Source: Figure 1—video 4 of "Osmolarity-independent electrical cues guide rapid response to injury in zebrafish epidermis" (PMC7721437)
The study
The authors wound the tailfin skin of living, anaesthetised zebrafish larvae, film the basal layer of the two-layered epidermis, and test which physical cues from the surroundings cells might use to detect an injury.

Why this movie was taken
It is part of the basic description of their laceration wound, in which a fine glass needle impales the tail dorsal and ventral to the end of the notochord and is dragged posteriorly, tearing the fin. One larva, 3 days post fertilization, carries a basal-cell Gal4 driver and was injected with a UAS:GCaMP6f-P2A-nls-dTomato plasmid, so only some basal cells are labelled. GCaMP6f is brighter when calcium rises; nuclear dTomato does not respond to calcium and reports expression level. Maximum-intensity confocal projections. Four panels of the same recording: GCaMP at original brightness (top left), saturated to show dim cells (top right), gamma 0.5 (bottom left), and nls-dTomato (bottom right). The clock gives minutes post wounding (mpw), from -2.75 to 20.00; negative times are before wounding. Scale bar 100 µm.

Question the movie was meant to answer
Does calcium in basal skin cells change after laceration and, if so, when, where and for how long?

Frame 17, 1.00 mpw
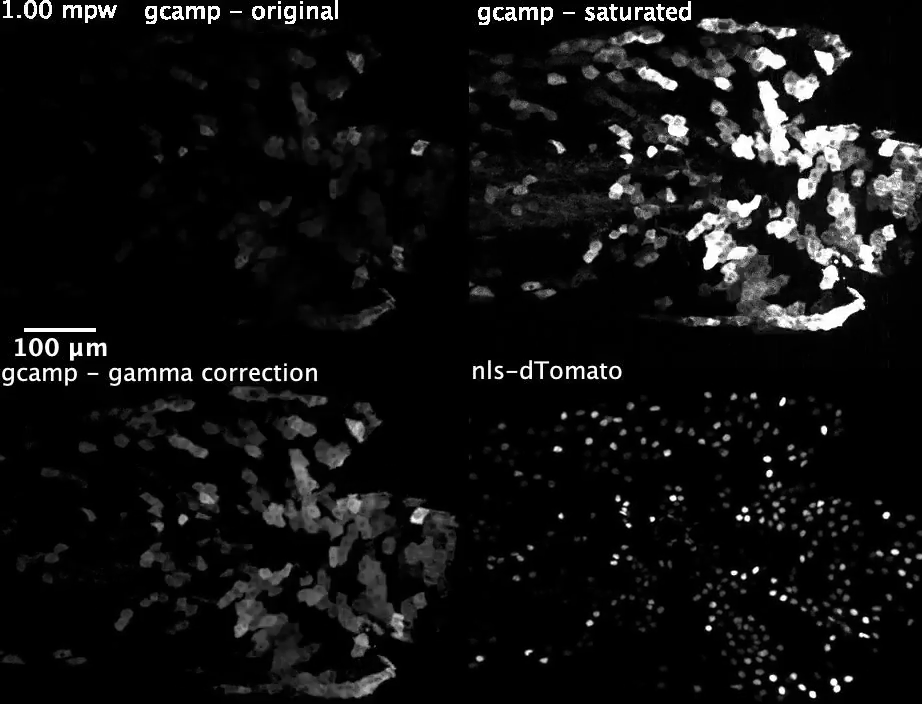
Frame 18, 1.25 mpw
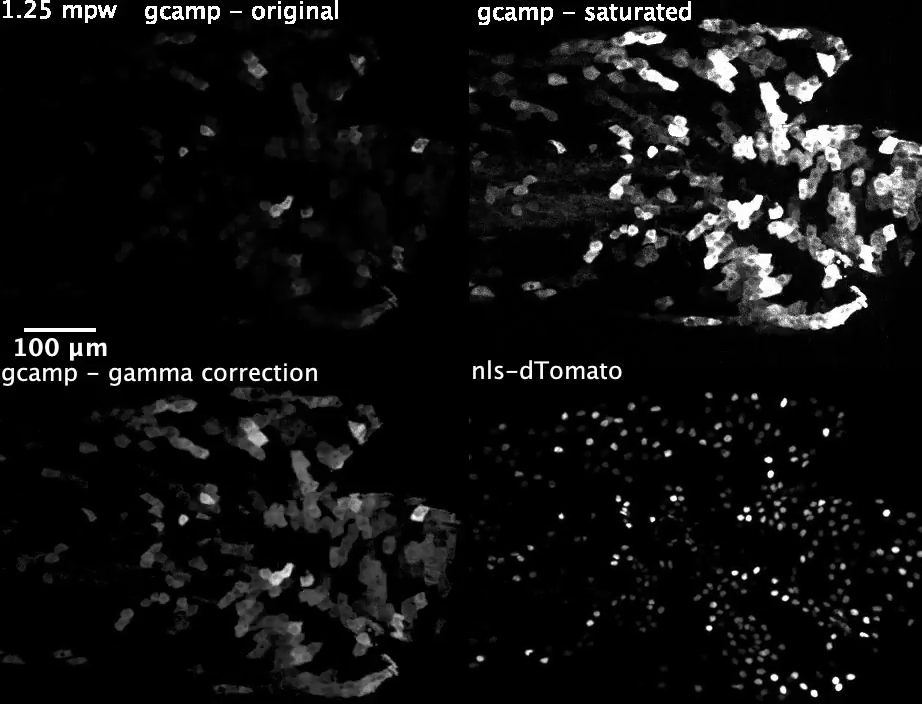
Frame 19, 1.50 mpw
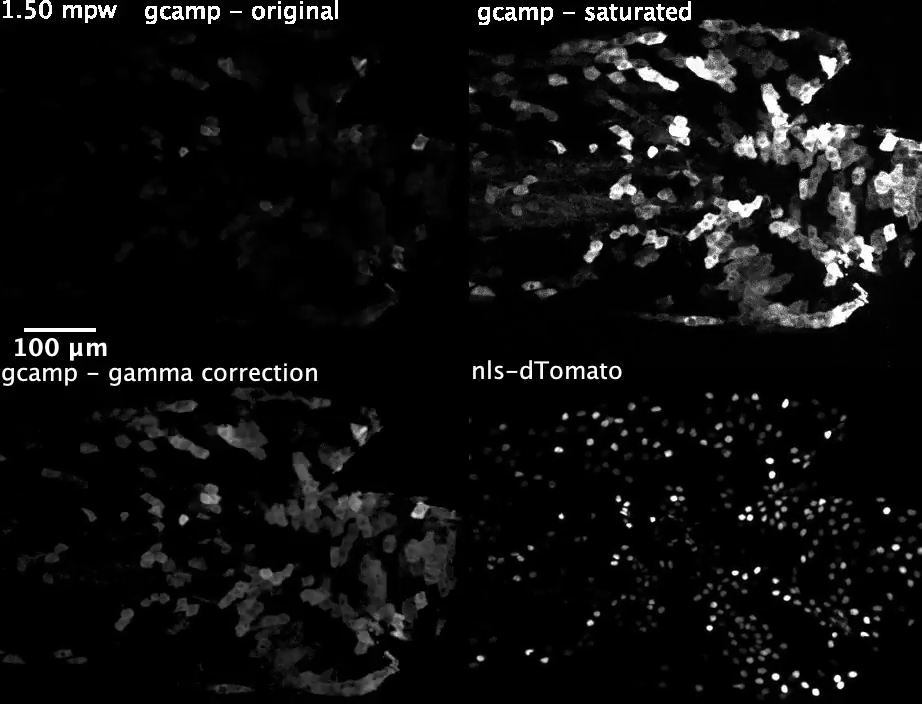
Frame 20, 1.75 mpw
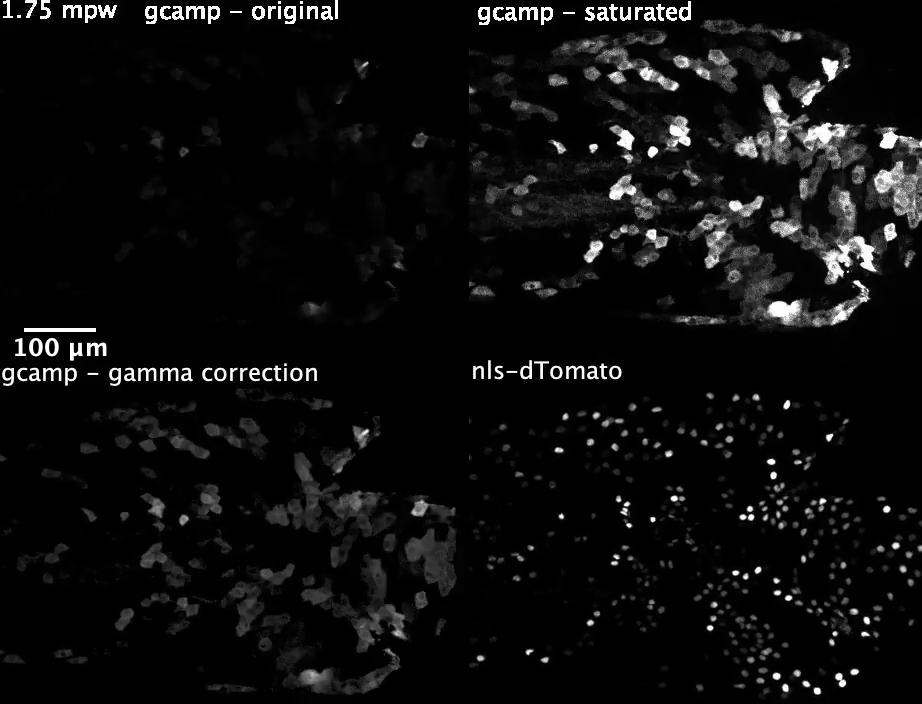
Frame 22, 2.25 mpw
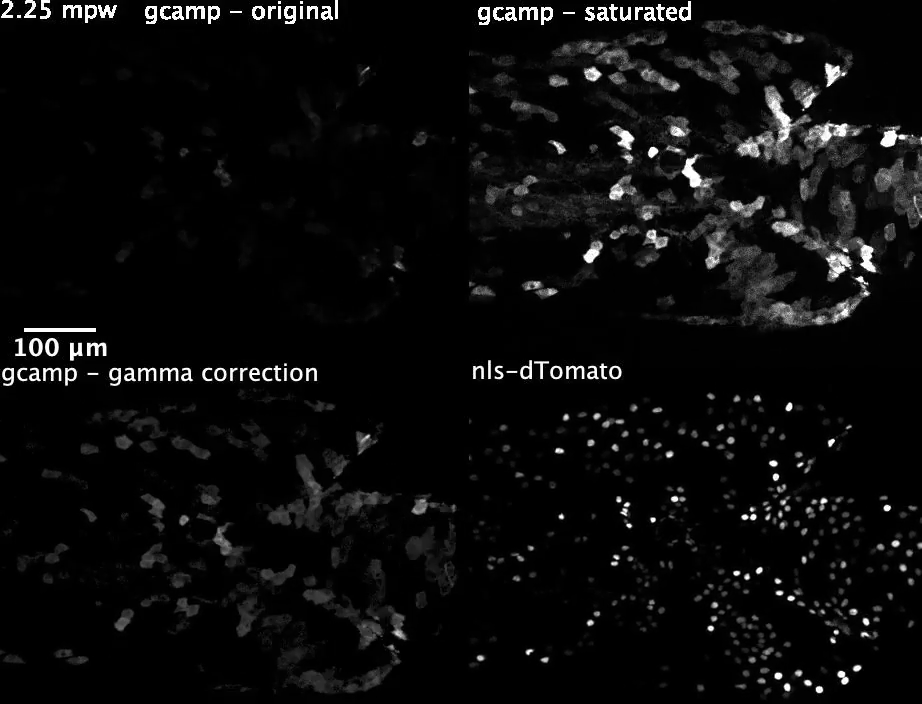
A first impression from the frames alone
A ring of cells around a probable neuromast lights together, then the activity moves to its posterior side. Seen: cells dim beforehand brighten together as a ring at 2.00 mpw. Most have faded by 2.25 mpw, when posterior-side cells are among the brightest in the field, and those drop within 15 s. Curved nuclei outlined this opening before wounding. Inference: the neuromast or its surrounding cells may release a local messenger, or act as a calcium relay, about two minutes after a distant injury. The background does not predict a sensory organ taking part in the skin wound response.

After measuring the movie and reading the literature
Late calcium flash rings a likely sense organ
In one fish larva, two minutes after the tail fin was torn, 8 of 10 labelled skin cells at the rim of a probable lateral-line sense organ flashed with calcium almost together, most likely one of the local repeat flashes that wounded skin is known to make; any part played by the organ is untested.

The tests that would show a sense organ taking part, namely a neuromast marker, organ ablation, faster frames and repeats in other larvae, cannot be run here. What follows is one event at one opening in one larva.

Tearing the fin sends calcium through the basal skin within a minute. At 2.00 mpw, thin cells around a 28 µm opening rose from 40 to 176 grey levels in one 15-s frame and fell to 57 in the next, while nuclear dTomato and the interior stayed flat. Eight of 10 labelled nuclei near the opening fired, against 1 of 28 farther out, a comparison chosen after seeing the ring. Elongated nuclei outlined the opening before wounding, and the authors call similar openings neuromasts in a LifeAct movie. The identity is likely, not shown.

The first reader's sequence needs correcting. Five of the 8 rim nuclei had already responded in the first minute. The posterior cells had flashed at 0.50 mpw as strongly as at 2.25 mpw (linear 19.1 and 18.9), and one of them lit together with the ring. Only the anterior rim was wholly new at 2.00 mpw.

Separate second flashes were common: 82 of 244 responding nuclei, or 65 of 236 by a stricter count. Larger neighbouring groups flashed at 1.00-1.25 mpw, away from this opening. I therefore favour a local late flash, common in wounded epidermis, which looks like a ring because the cells lie around a gap. Fly wound cells repeat in about 40%, zebrafish fin folds oscillate, and mouse basal cells spike in neighbourhoods.

Several measurements go against this. The flash stopped at the rim. Of 616 ring-shaped neighbourhoods elsewhere, 612 were less synchronous, and the 4 that matched came from one patch. An incoming front was hardly seen: in the frame before, 0 of 23 rim and adjacent nuclei had a new onset. Late onsets fit a moving plane only weakly (16 cells, R2 0.41, p 0.03). They do not fit spread from the centre, but 15-s frames would miss a fast one. Border cells coupled to each other, or a messenger from the organ, therefore remain open; both are untested.

The paper neither reports nor plots the ring: its stills skip 2.00 mpw and its plots pool cells and larvae. My searches found no neuromast ring response. The deciding experiment is faster imaging of several neuromasts, with and without hair cells, scoring rim cells against ordinary neighbours.

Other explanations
1. Rim cells are a specially coupled border that fires as a unit (about 18% as the main reason). For: 8/10 v 1/28, a first response of the anterior rim, and 612 of 616 neighbourhoods less synchronous. Against: one firing of one opening; one ventral patch away from it was as synchronous; 5 of the 8 had responded earlier while the anterior rim stayed silent, so the rim did not act as a unit in the first wave. Needs repeat events at several neuromasts and gap-junction block; cannot be run here.
2. The neuromast releases a messenger such as ATP (about 8%). For: arrival around a closed rim in one 15-s frame with hardly any visible incoming front at frame 20. Against: no radial ordering of late times (p 0.90), though at 15 s a fast radial spread would not be resolved, so this does not exclude it; the neuromast interior shows no sensor signal. Needs organ ablation and faster imaging; cannot be run here.
3. Mosaic labelling exaggerates a ring: possible contribution, but 28 labelled nuclei at 39-83 µm were available and 27 stayed quiet at frame 21.
4. Artefact (under 2%): stable dTomato and interior; event present in all GCaMP panels.
5. The opening is not a neuromast but an unlabelled clone (about 15%, independent of the others): no hair-cell or neuromast marker.

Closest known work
Nearest opened: PMC8032883 (passages), mosaic GCaMP6s in the zebrafish larval fin fold, calcium oscillations after wounding, blocked by thapsigargin. Same: tissue, sensor type, repeat calcium after injury. Differs: oscillations at the wound; nothing found on calcium at neuromasts.
PMC3629559 (passages), fly embryo wound: about 40% of cells oscillate as the wave resolves, about 30% only once. Same: late repeat flashes, near our 28-34%. Differs: fly, no sense organ.
PMC10140546 (passages), unwounded mouse basal epidermis: 31% of events are clusters of neighbours. Same: synchronous neighbourhoods. Differs: species, no wound.
PMC5317010 (abstract only): fly discs with waves and local spikes.
LEFT AS NEW: one ring-shaped flash limited to the rim of one probable neuromast, including an anterior rim silent in the first wave. Searches for neuromast with calcium, wound, skin, border cells or ATP found no ring response, within open-access titles and abstracts.

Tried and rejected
Artefact: rejected from dTomato, interior and all GCaMP panels. Radial spread from the centre: no fit, but 15-s frames cannot exclude a fast one. Uniqueness of a late group flash: rejected, larger groups flash at frames 17-18. Posterior cells as purely late: rejected, they flashed at 0.50 mpw. A second opening just posterior, part of whose rim lit at frames 13-14, was too sparsely outlined to test. Limits: the threshold of 40 levels is on a saturated display, which hides rises in bright cells; nucleus tracking is less safe near the torn margin; the ring-neighbourhood null uses overlapping samples. Not possible here: repeat in other larvae, neuromast marker, ablation, gap-junction or ATP block, faster frames.

